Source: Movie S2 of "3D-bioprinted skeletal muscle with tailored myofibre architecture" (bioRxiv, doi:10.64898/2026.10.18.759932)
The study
The authors print engineered skeletal muscle tissues from a bioink containing C2C12 mouse myoblasts, around sets of thin PDMS pillars, choosing print path and pillar layout with the aim of setting muscle fibre direction. They then examine fibre orientation and the response to electrical pulses.

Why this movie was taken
It tests a set of tissues modelled on twelve superficial human face muscles (frontalis, orbicularis, procerus, transverse nasalis, zygomaticus major, risorius). Each was cultured separately for 14 days in differentiation medium, then laid out flat in a face-like 2D arrangement in a dish of medium, off the pillars; the methods say tissues were locally glued with fibrin to each other and/or to a skull model (no skull is used here). Two graphite electrodes deliver one bout of tetanic-type stimulation (4 ms pulses, 1.5 V/mm; frequency not restated here, 30 Hz for the paper's other tissues). Single view, ordinary colour video from a smartphone at 24 frames per second; no fluorescent markers. No clock or stimulus mark is known, so stimulus timing is unsure. Scale bar 2 mm.

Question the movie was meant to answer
Do the tissues move when stimulated, and if so, which ones and in what directions?

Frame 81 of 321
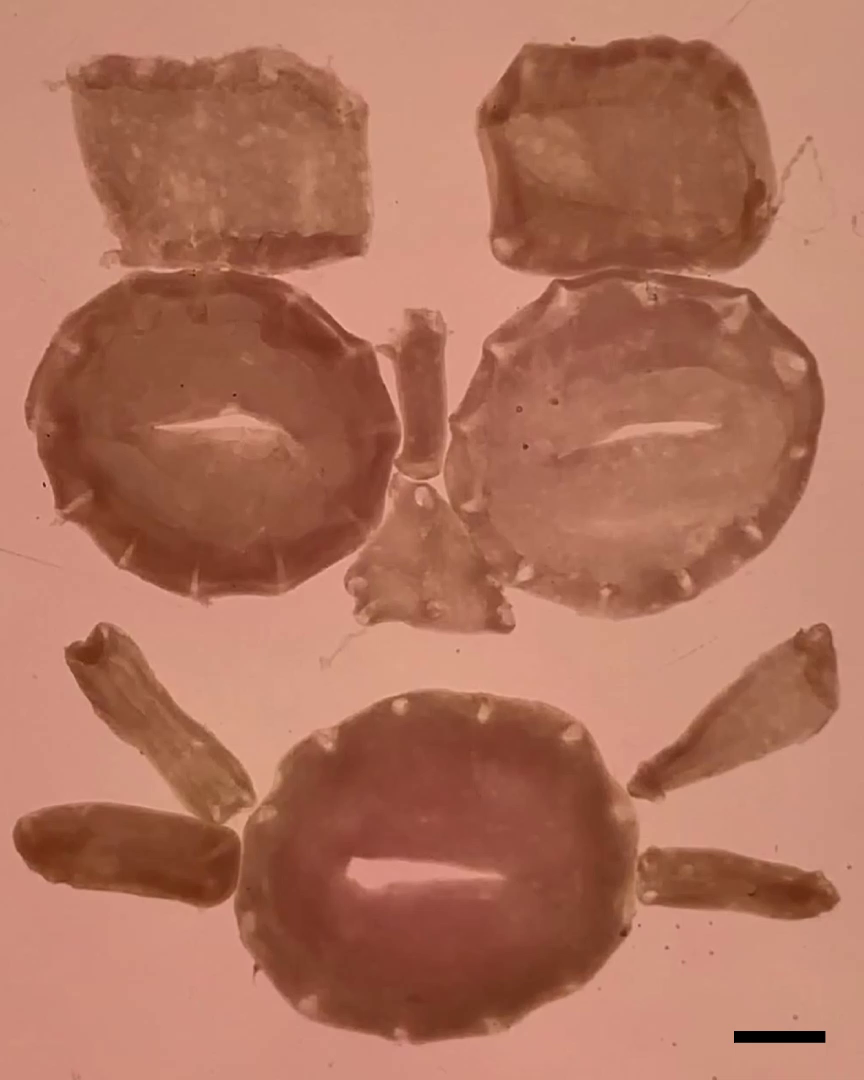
These are engineered muscles: in each piece, C2C12 myoblasts should have fused into multinucleate myotubes during two weeks of differentiation. A field pulse depolarises the myotube membrane, calcium leaves the sarcoplasmic reticulum, and myosin pulls on actin. If pulses arrive faster than the cells can relax, twitches fuse into a sustained tetanus. Shortening should follow the fibre axis, so straps should draw their ends together, while circular fibres should narrow a ring's opening. The experiment asks whether these tissues do so.

The tissues have kept their printed forms off the pillars: two frontalis sheets, two eye rings and a mouth ring with slit openings, the small procerus and nasalis, and strap- or fan-shaped zygomaticus and risorius. Pale gaps around the ring margins probably mark former pillar sites, where the cells compacted the matrix around an anchor. Darker rims and straps suggest thicker or denser tissue; individual myotubes and their direction cannot be resolved.

The three slits are open and no piece looks obviously bunched, consistent with rest, but one frame cannot exclude contraction already under way. Without pillars, shortening meets little resistance. Narrow gaps separate the mouth ring from some cheek muscles, so those may act alone rather than pull its corners.

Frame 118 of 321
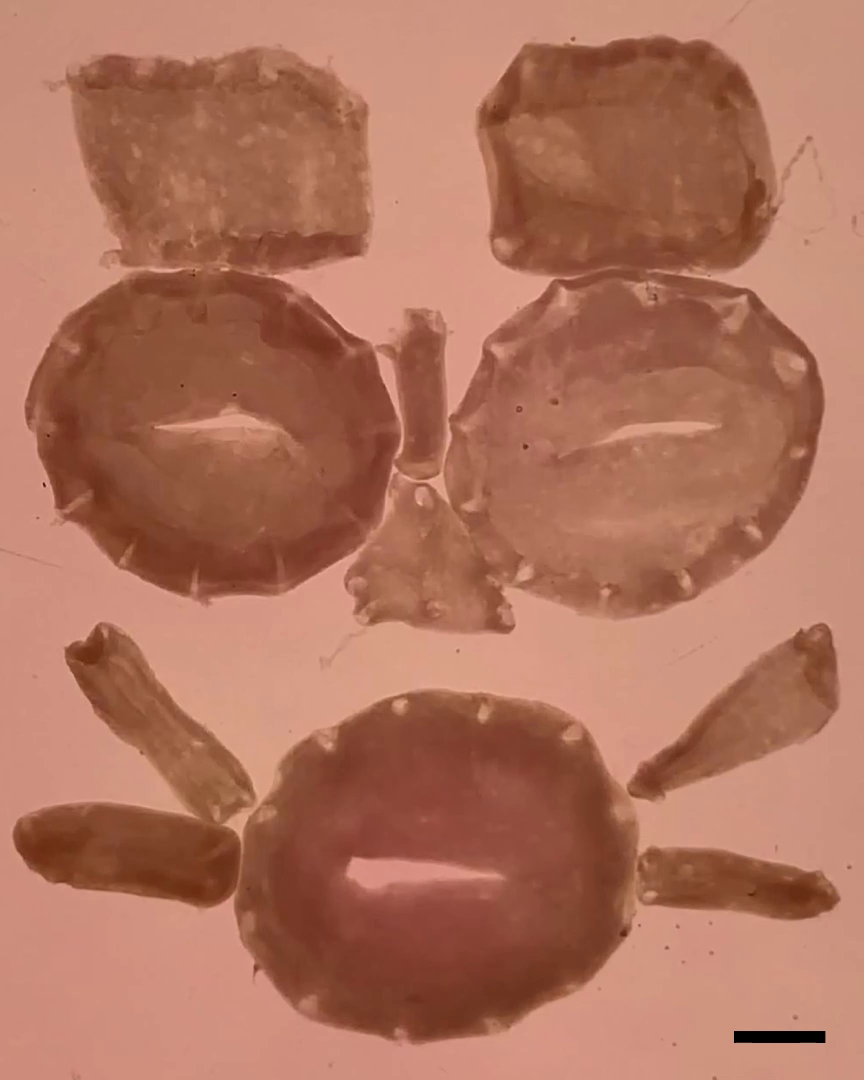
The tissues cannot be judged over these 1.5 seconds, because the movie simply holds one still picture: apart from compression, every image is identical, down to the fine grain that live footage renews each time. Open slits, straight cheek straps and an upright procerus are therefore one resting posture seen repeatedly, not a measured period of quiet.

That posture still serves as a baseline. It probably shows myotubes at rest, with cytosolic calcium low and few myosin cross-bridges cycling, since no piece looks bunched or bent. Nothing here, however, tells us whether the tissues twitched spontaneously before stimulation, as cultured myotubes can, or when the pulses began. Only live images with shortening or relaxation can settle whether this is rest or a contraction already held.

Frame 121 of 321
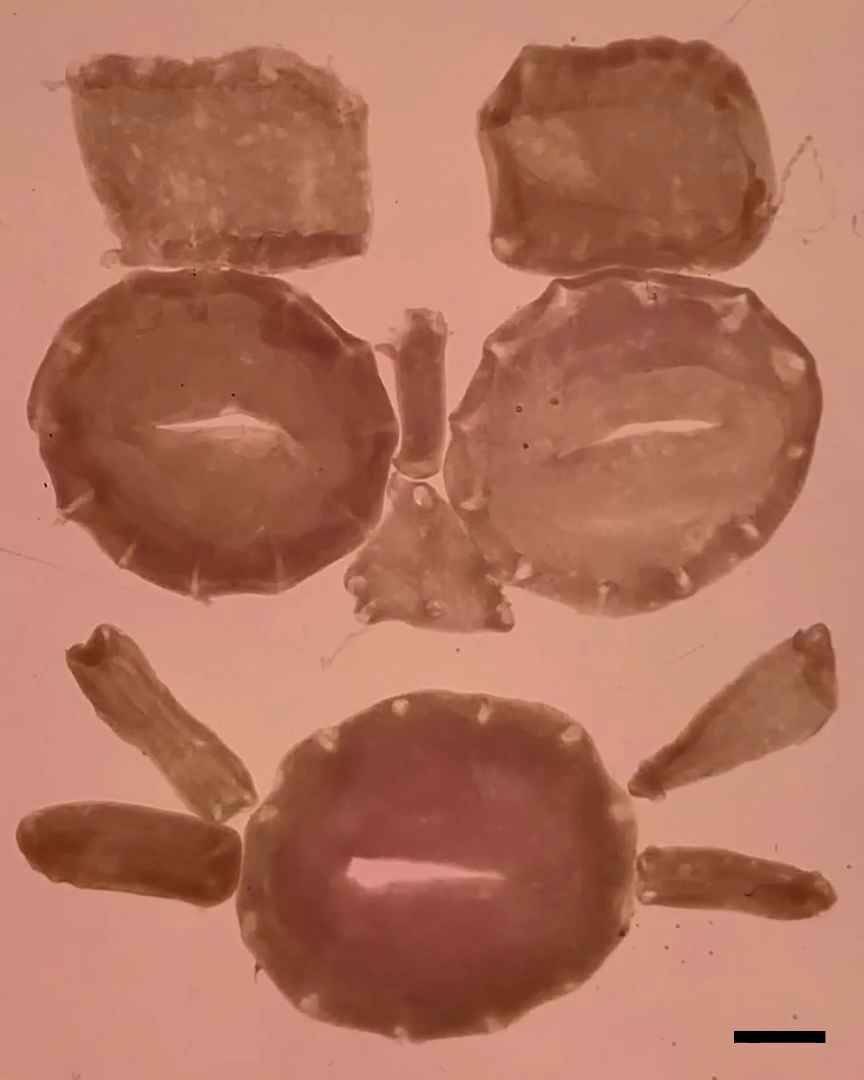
The tissues begin contracting, almost all together, in the first live images after the held still. The outer margins of both eye rings and the mouth ring come inward, and all the muscles shorten slightly: both risorius and zygomaticus muscles by about 1%, the mouth and left-hand eye rings by about 1% in width, and the inner edge of the scale-bar-side frontalis by a little over 1%. Marks in the dish stay put and opposite sides of the face approach each other, so camera motion is not the cause.

Such shared timing fits a field pulse depolarising separate tissues at once, with calcium release starting cross-bridge cycling within milliseconds. It also favours rest over a held contraction in the picture before.

Both risorius muscles behave alike: the free outer tip moves about 3% of the way toward the mouth-side end's position at most, and the inner end follows the retreating mouth margin by less, so each both shortens and is carried. The three slits begin to narrow. One step cannot yet distinguish a twitch from the start of a tetanus.

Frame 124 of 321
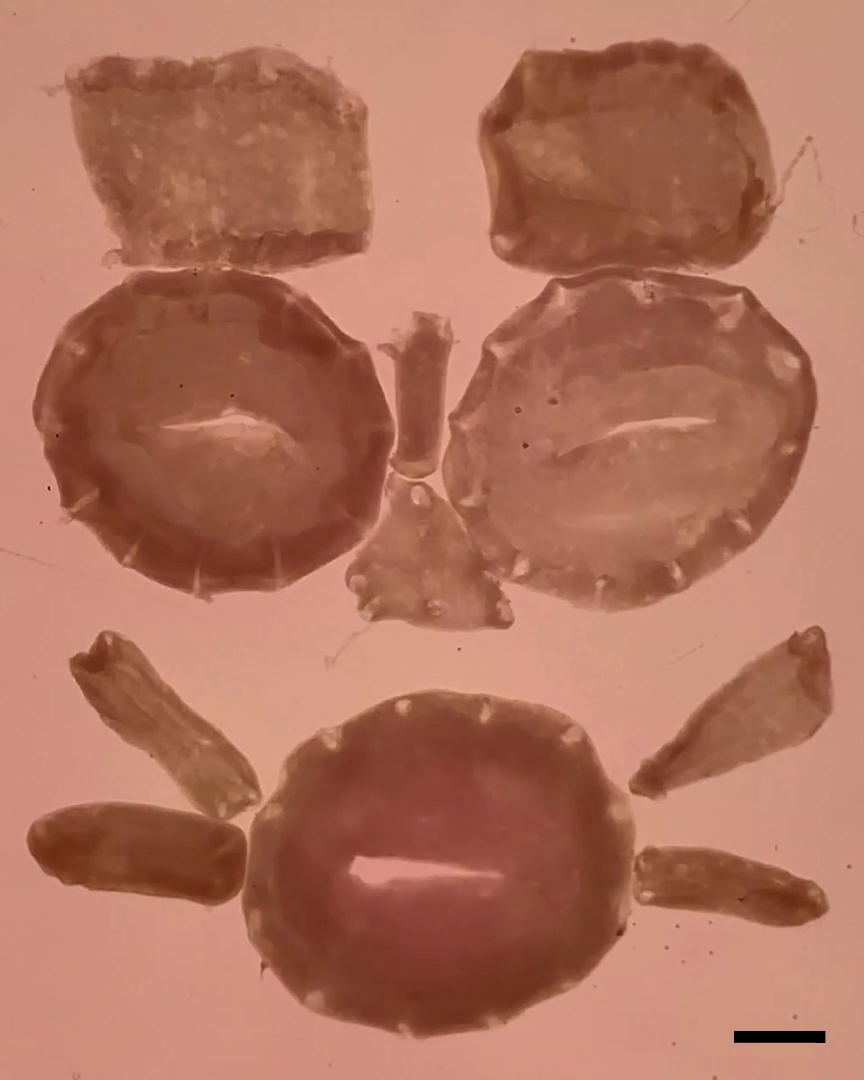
The contraction is deepening in every tissue, with no sign of relaxation. Both risorius muscles, both zygomaticus muscles and the procerus each lose a further 2 to 3% of resting length, mainly by drawing in their free outer tips. The scale-bar-side risorius starts to swing chinward and the procerus starts to tilt its upper end toward the scale-bar-side eye, each by a few degrees, which suggests uneven force or grip along their edges. Marks in the dish stay still.

The frontalis sheets shorten too: the inner edge of the scale-bar-side sheet loses about 4% of its height, the strongest change in the face, and the rest of the sheets 1 to 3%. The nasalis narrows at its base by about 2%. The mouth and left-hand eye rings narrow by 2 to 3%, and all three slits visibly thin, as expected if fibres around an opening draw its lips together.

Continuing calcium release and cross-bridge cycling would explain the build-up, consistent with a developing tetanus. Only one new image arrives in these 125 ms, so pulse-by-pulse steps cannot be seen, and a slow twitch still rising to its peak remains possible.

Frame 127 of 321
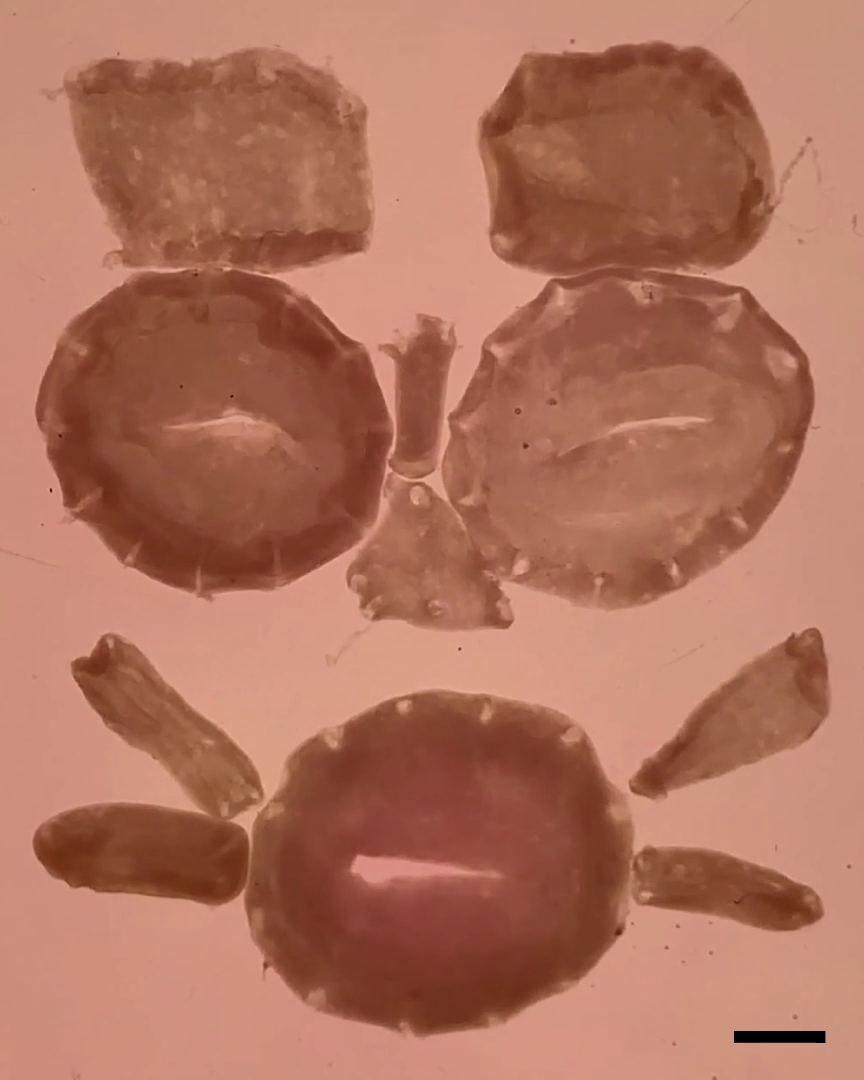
The muscles are still shortening about 250 ms after the first visible movement, by the playback clock. This fits a tetanus building up, in which each pulse releases calcium before the last has been cleared, so that cross-bridge force adds. In other C2C12 tissues force peaked at 35 Hz (PMC9421439), so the paper's usual 30 Hz should fuse twitches nearly completely. A single slow twitch is not yet excluded: the movie gives a new image only every third frame, as slowed footage would, so real elapsed time may be shorter.

The gain is smaller than in the previous equal step. Both risorius muscles, both zygomaticus muscles and the procerus add 1 to 2%, as does the inner edge of the scale-bar-side frontalis; the other frontalis edges and the nasalis add up to 1.5%. The mouth and left-hand eye rings narrow by about another 1%, and the slits keep thinning. Myosin probably now works against increasingly compressed matrix.

Both risorius inner ends follow the mouth margin inward, suggesting adhesion on both sides. The ring's contraction therefore carries them, and they do not pull its corners outward.

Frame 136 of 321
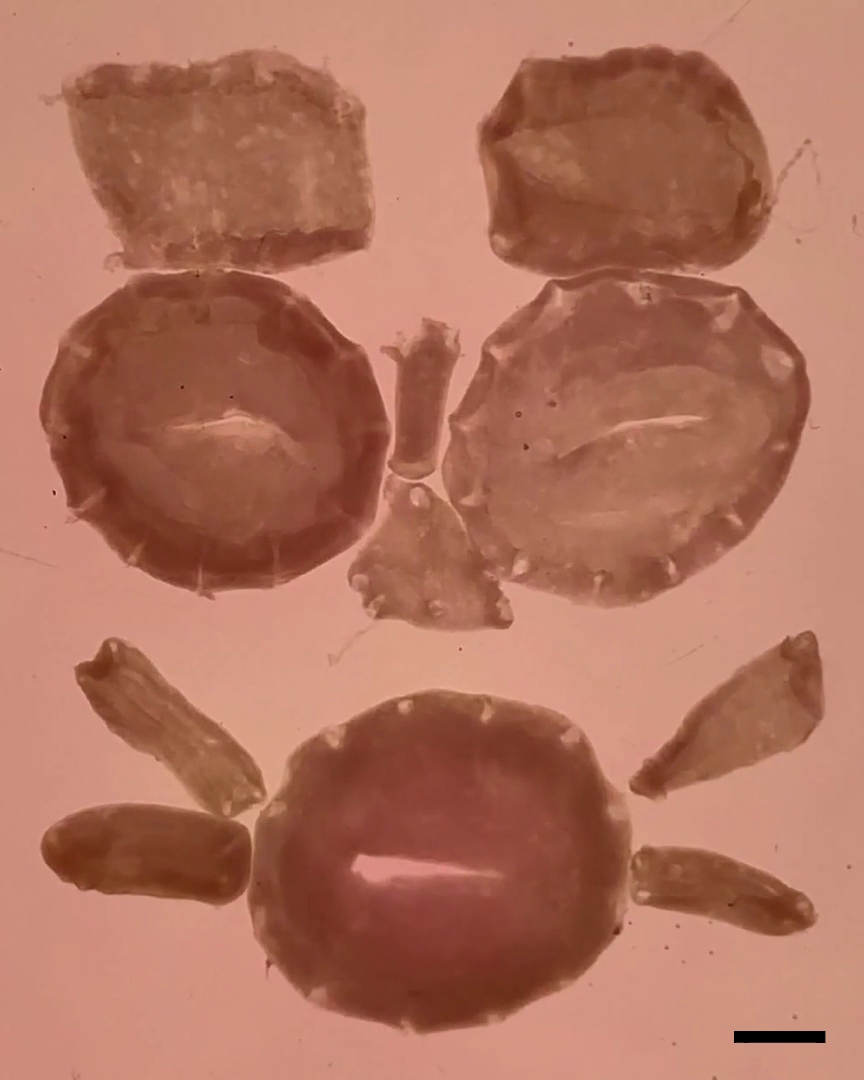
The muscles go on shortening for another 375 ms of playback, more slowly, and without visible relaxation. This makes a single twitch less likely and fits a fused or nearly fused tetanus; ripple from individual pulses would be missed, since only about eight new images arrive per second and the footage may be slowed. Calcium probably stays high while cross-bridges work against increasingly compressed matrix and medium drag, so each step is smaller.

Both risorius muscles and both zygomaticus muscles lose 2 to 3% more length, and the procerus about 2%. The scale-bar-side risorius swings and bows further chinward, suggesting stronger shortening along that edge, and the procerus keeps tilting toward the scale-bar-side eye.

The frontalis sheets contract clearly: the inner edge of the scale-bar-side sheet loses another 2 to 3% and the left-hand sheet about 1%, as their upper edges descend toward the eyes. The nasalis base narrows by about 2%. The mouth and eye rings narrow by 1 to 2%, and their slits thin further, the eye slits most, so the contraction partly closes the openings.

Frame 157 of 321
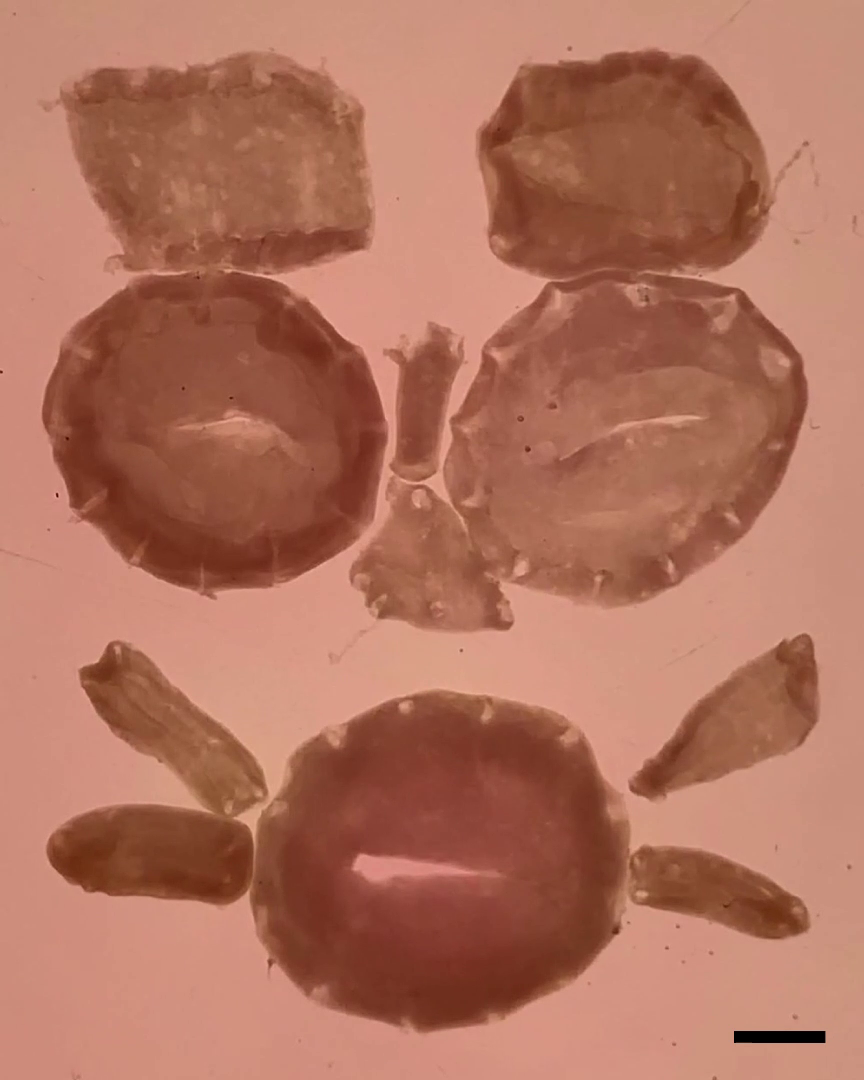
The muscles hold their tetanus for another 875 ms of playback and still shorten, but only creep now, so pulses are probably still arriving. Without them, the sarcoplasmic reticulum should reclaim calcium within a few hundred milliseconds, yet no muscle visibly relaxes or fatigues; shortening this prolonged no longer fits a single twitch, even if the footage is slowed. Active force is probably nearing balance with compressed matrix, and slow squeezing of fluid from the tissue could explain the remaining creep.

The risorius and zygomaticus muscles and the procerus each lose about 1.5 to 2.5% more. The scale-bar-side risorius swings a little further chinward and the procerus tilts by about another degree. The mouth and eye rings narrow by about 1 to 1.5%, and the slits thin slightly further without closing.

The inner edge of the scale-bar-side frontalis shortens by another 2 to 3%, and the other frontalis edges by about 0.5 to 1%; lower edges move less than upper ones, so the sheets contract vertically. The nasalis base narrows by another 1 to 1.5%, so it shortens as well as being carried.

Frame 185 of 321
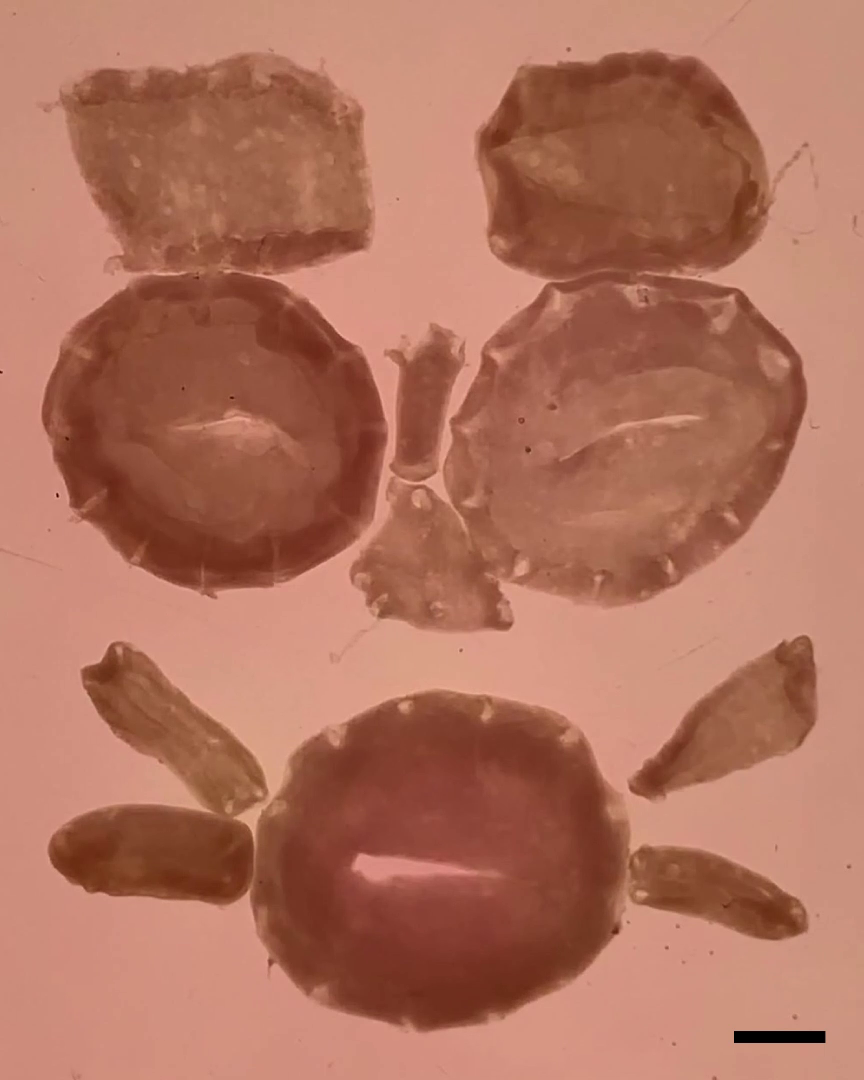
The muscles have reached a near-plateau, holding the shortened state for another 1.2 s of playback. Active force probably now almost balances the elastic push-back of compressed matrix. Only slight creep remains: the risorius, zygomaticus and procerus muscles, the frontalis sheets and the nasalis each shorten by less than 1%, while the mouth ring and left-hand eye ring no longer narrow. The scale-bar-side risorius keeps its chinward bend. All three slits are much thinner than at rest but not closed.

At this plateau the cheek muscles and procerus are about 8 to 12% shorter than at rest. The inner edge of the scale-bar-side frontalis is shorter by nearly 13%, so it belongs among the strongest responders.

No tissue clearly re-lengthens, so pulses are probably still renewing cytosolic calcium and cross-bridges are still cycling. Slow recoil could hide the end of stimulation, but the remaining inward creep argues against that. Fatigue has not lengthened any muscle visibly, although position alone cannot reveal a modest fall in force, and what the tissue regains on release will show how much shortening was active.

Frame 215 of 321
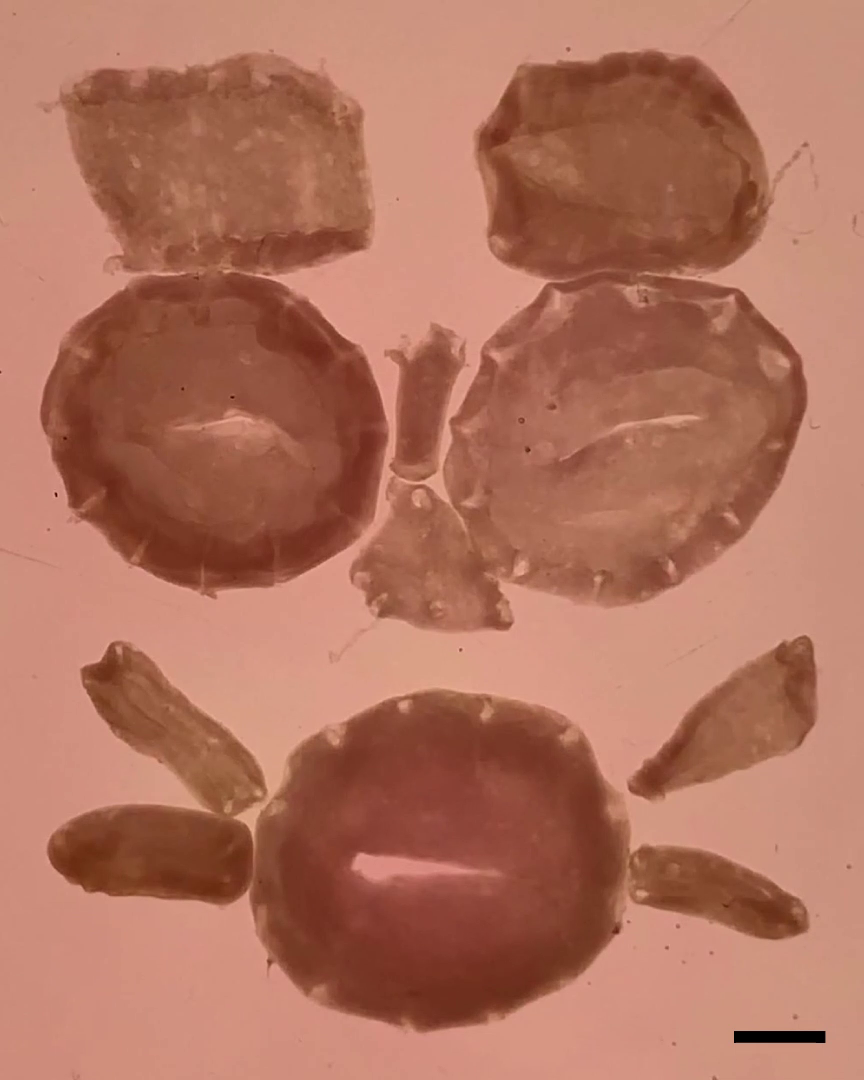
The muscles still hold nearly all of their shortening about 3.9 s after onset by the playback clock, but the inward creep has stopped. Over these 1.25 s the left-hand eye ring and the inner edge of the scale-bar-side frontalis give back about 0.6%, and the mouth ring about 0.3%. The risorius opposite the scale bar eases outward at its free tip by less than 0.5% of its length, but its inner end moves with it, so it is carried by the widening mouth ring without regaining length. The procerus and nasalis hold their length and the scale-bar-side risorius keeps its bend. All three slits stay thin, although the mouth slit reopens slightly.

The shifts are small but run in the same direction in several tissues. Active force may have slipped just below the matrix's elastic push-back, probably through early fatigue, with less calcium released per pulse or less force per cross-bridge. Pulses are probably still arriving, since their end should bring faster, more widespread re-lengthening. However, if the tissue recoils very slowly, stimulation could already have stopped, and the plateau alone cannot exclude that.

